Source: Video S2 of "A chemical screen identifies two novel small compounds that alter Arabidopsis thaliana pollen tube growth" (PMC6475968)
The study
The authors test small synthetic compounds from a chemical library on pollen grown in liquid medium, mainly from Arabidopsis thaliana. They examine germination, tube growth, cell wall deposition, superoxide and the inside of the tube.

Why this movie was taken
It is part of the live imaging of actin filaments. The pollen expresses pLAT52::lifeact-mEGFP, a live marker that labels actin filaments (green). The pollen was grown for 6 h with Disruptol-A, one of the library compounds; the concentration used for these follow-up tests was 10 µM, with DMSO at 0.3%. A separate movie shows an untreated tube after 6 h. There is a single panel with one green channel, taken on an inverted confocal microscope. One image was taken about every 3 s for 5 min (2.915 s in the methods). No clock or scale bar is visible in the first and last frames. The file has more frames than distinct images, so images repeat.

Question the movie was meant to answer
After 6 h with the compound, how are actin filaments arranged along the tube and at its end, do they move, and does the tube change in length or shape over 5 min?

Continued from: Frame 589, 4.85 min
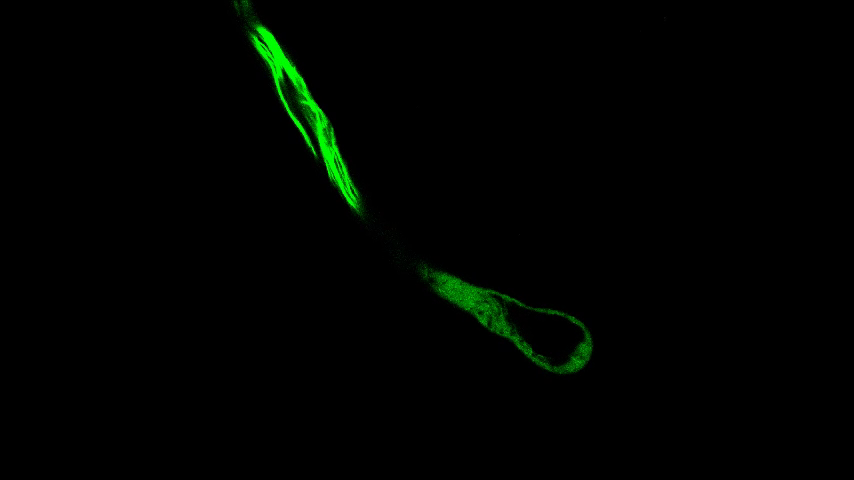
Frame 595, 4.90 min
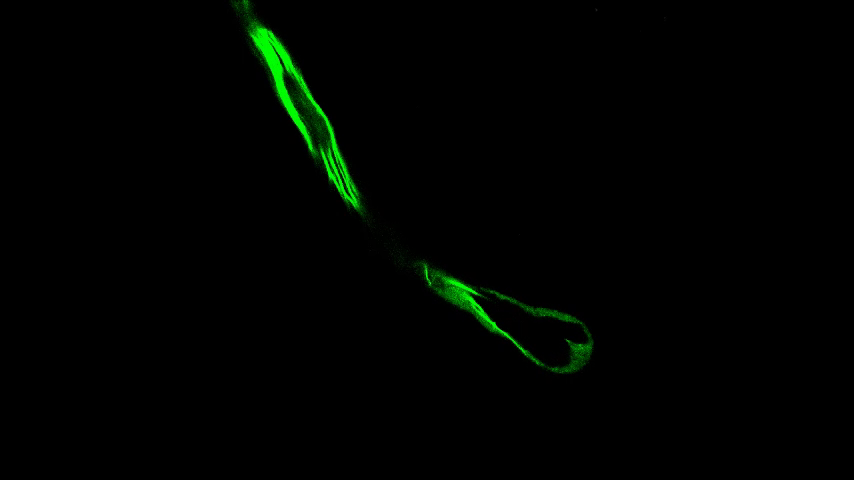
The cell almost certainly did not rearrange itself here; the sequence jumps back to about the opening state. Shank bundles, neck cytoplasm and apical layer all change together within about 3 s, giving bundles parted around a weakly labelled region, sharp flank bundles and a pointed apical extension. No streaming or actin turnover seen earlier was that fast or that coordinated. This exact arrangement has not appeared before, yet it lies close to the first view, so it is a separate moment from the beginning of the recording rather than a repeat of a view already shown.

Read as start against end, the pair summarises 5 min of biology. The shank keeps lengthwise actin throughout, but its mass shifts from a thick bundle on one flank to merged bundles along the other, probably by sliding and re-bundling, with some change of focus possible. In the swelling, sharp bundles give way to diffuse cytoplasm packed at the neck, so filaments loosened or left focus; bleaching is unlikely because the diffuse label at the apex is no dimmer at the end. The tip outline coincides to within a few per cent of the tube's width and neither state has a fringe: after 6 h with Disruptol-A, this tube remains motile inside without measurable extension.

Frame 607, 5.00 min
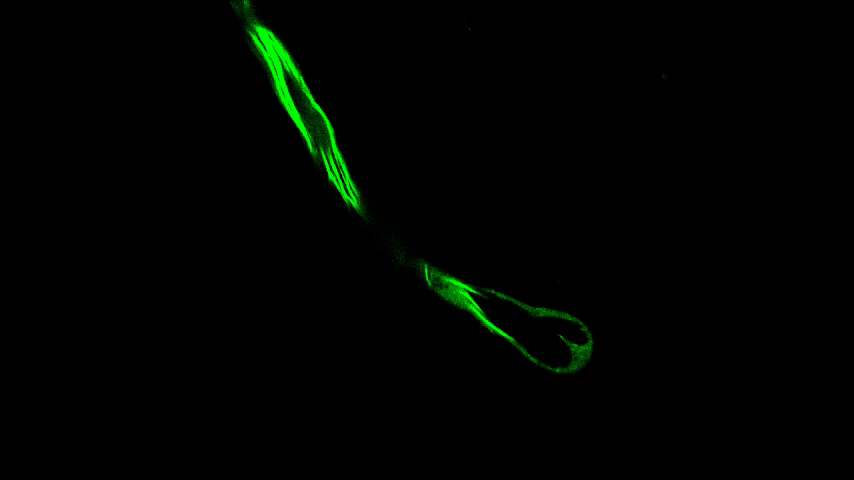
The tube's actin is re-sorting over about 6 s, and these views lead smoothly into the opening one. They are therefore almost certainly the moments just before 0.00 min, placed at the end, so they show how the early changes began rather than a new response after 5 min. In the shank, the thick flank bundle resolves into narrower parallel strands by 5.00 min, as expected if myosin-driven sliding spreads filaments sideways, though a small tilt in focus could also separate them. The strands keep their lengthwise order.

In the swelling, the pointed extension of apical cytoplasm lengthens steadily into the lumen. Probably a transvacuolar strand is being drawn out or is coming into focus; its tip leads directly to the short strand seen near the apex at 0.00 min. On the weaker flank the kink straightens while the sharp actin signal recedes toward the neck, leaving diffuse label along the thin part of the layer. That recession continues without a break in the first seconds of the opening, as expected for sliding, disassembly or gradual loss of focus.

The neck rod persists and the tip outline holds, with no subapical fringe, so again internal motility accompanies no visible extension.

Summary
In a pollen tube, actin bundles carry myosin-driven traffic, and in a growing tip that traffic supplies wall material. After 6 h with Disruptol-A, this tube still moves its contents without visibly elongating. Its swollen end, nearly twice as wide as the shank, holds a thin peripheral cytoplasm around a large unlabelled space, probably a vacuole. A probable transvacuolar strand shifts and joins the periphery by about 0.30 min. Cytoplasm collects at the neck by 1.53 min, travels steadily along one flank at about two shank widths per minute (2.13 min) and thickens the apical shoulder by 3.07 min. A second mass spreads only about midway, and cytoplasm gathers again near the neck by 4.11 min.

Shank bundles stay lengthwise but separate, merge across the tube (1.39 to 2.13 min) and, from 3.71 to 4.85 min, repeatedly fold and rejoin, probably by myosin-driven sliding. Meanwhile, sharp bundles in the swelling give way, with brief recoveries, to diffuse label. The views from 4.90 min are not a late response: they lead smoothly into the first one, so they almost certainly show the moments just before 0.00 min, and the biological record ends near 4.85 min.

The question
The movie answers the question largely, for one tube. For arrangement, the shank keeps thick, mostly lengthwise bundles (0.00, 2.13, 4.11 min), whereas the end has flank bundles that become mostly diffuse, and no subapical fringe is seen. Movement is answered clearly: bundles shift, fold and regroup, and cytoplasm streams (0.99 to 3.07 min), although focus changes may explain some appearances and disappearances. The tip stays put to within a few per cent of the tube's width from 0.00 to 4.85 min, and the outline keeps its shape; only the inner border of the cytoplasm changes. The untreated tube in the companion movie advances by more than one and a half of its own widths in the same time, with lifeact signal concentrated at its tip and no large unlabelled space there. Very slow growth remains possible, and one tube per condition cannot show that the compound caused this state.

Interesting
1. The end is occupied by a vacuole-like space where a growing tube would normally have vesicle-rich cytoplasm. Lost polarity may have let a vacuole advance, or ageing may have done so. I am fairly confident of the space, less so of its identity. A tonoplast marker followed from compound addition, with DMSO controls, would test this.

2. Sharp bundles fade in the swelling, mainly between 1.34 and 1.49 min, while shank bundles persist. Local calcium, pH or actin-binding proteins might destabilise them there. Confidence is low, because the rod at the neck dims over the same seconds and partly returns later, as a focus shift would produce; the shank label is too near the display limit to reveal a modest loss. Bleaching is unlikely, since diffuse apical label holds. Fast z-stacks with a second actin marker and a calcium sensor would help.

3. A cytoplasmic packet reaches the apical region without visible extension, suggesting that growth fails at vesicle fusion or wall expansion, or that the packet lacks secretory vesicles. In growing Arabidopsis tubes, actin polymerises continuously from the apical membrane and growth requires it (PMC7744591), so lost apical assembly is another candidate. The movement is clear; its meaning is a guess. Vesicle, exocytosis and formin markers, myosin inhibition or myosin XI mutants, and compound washout could distinguish these possibilities.

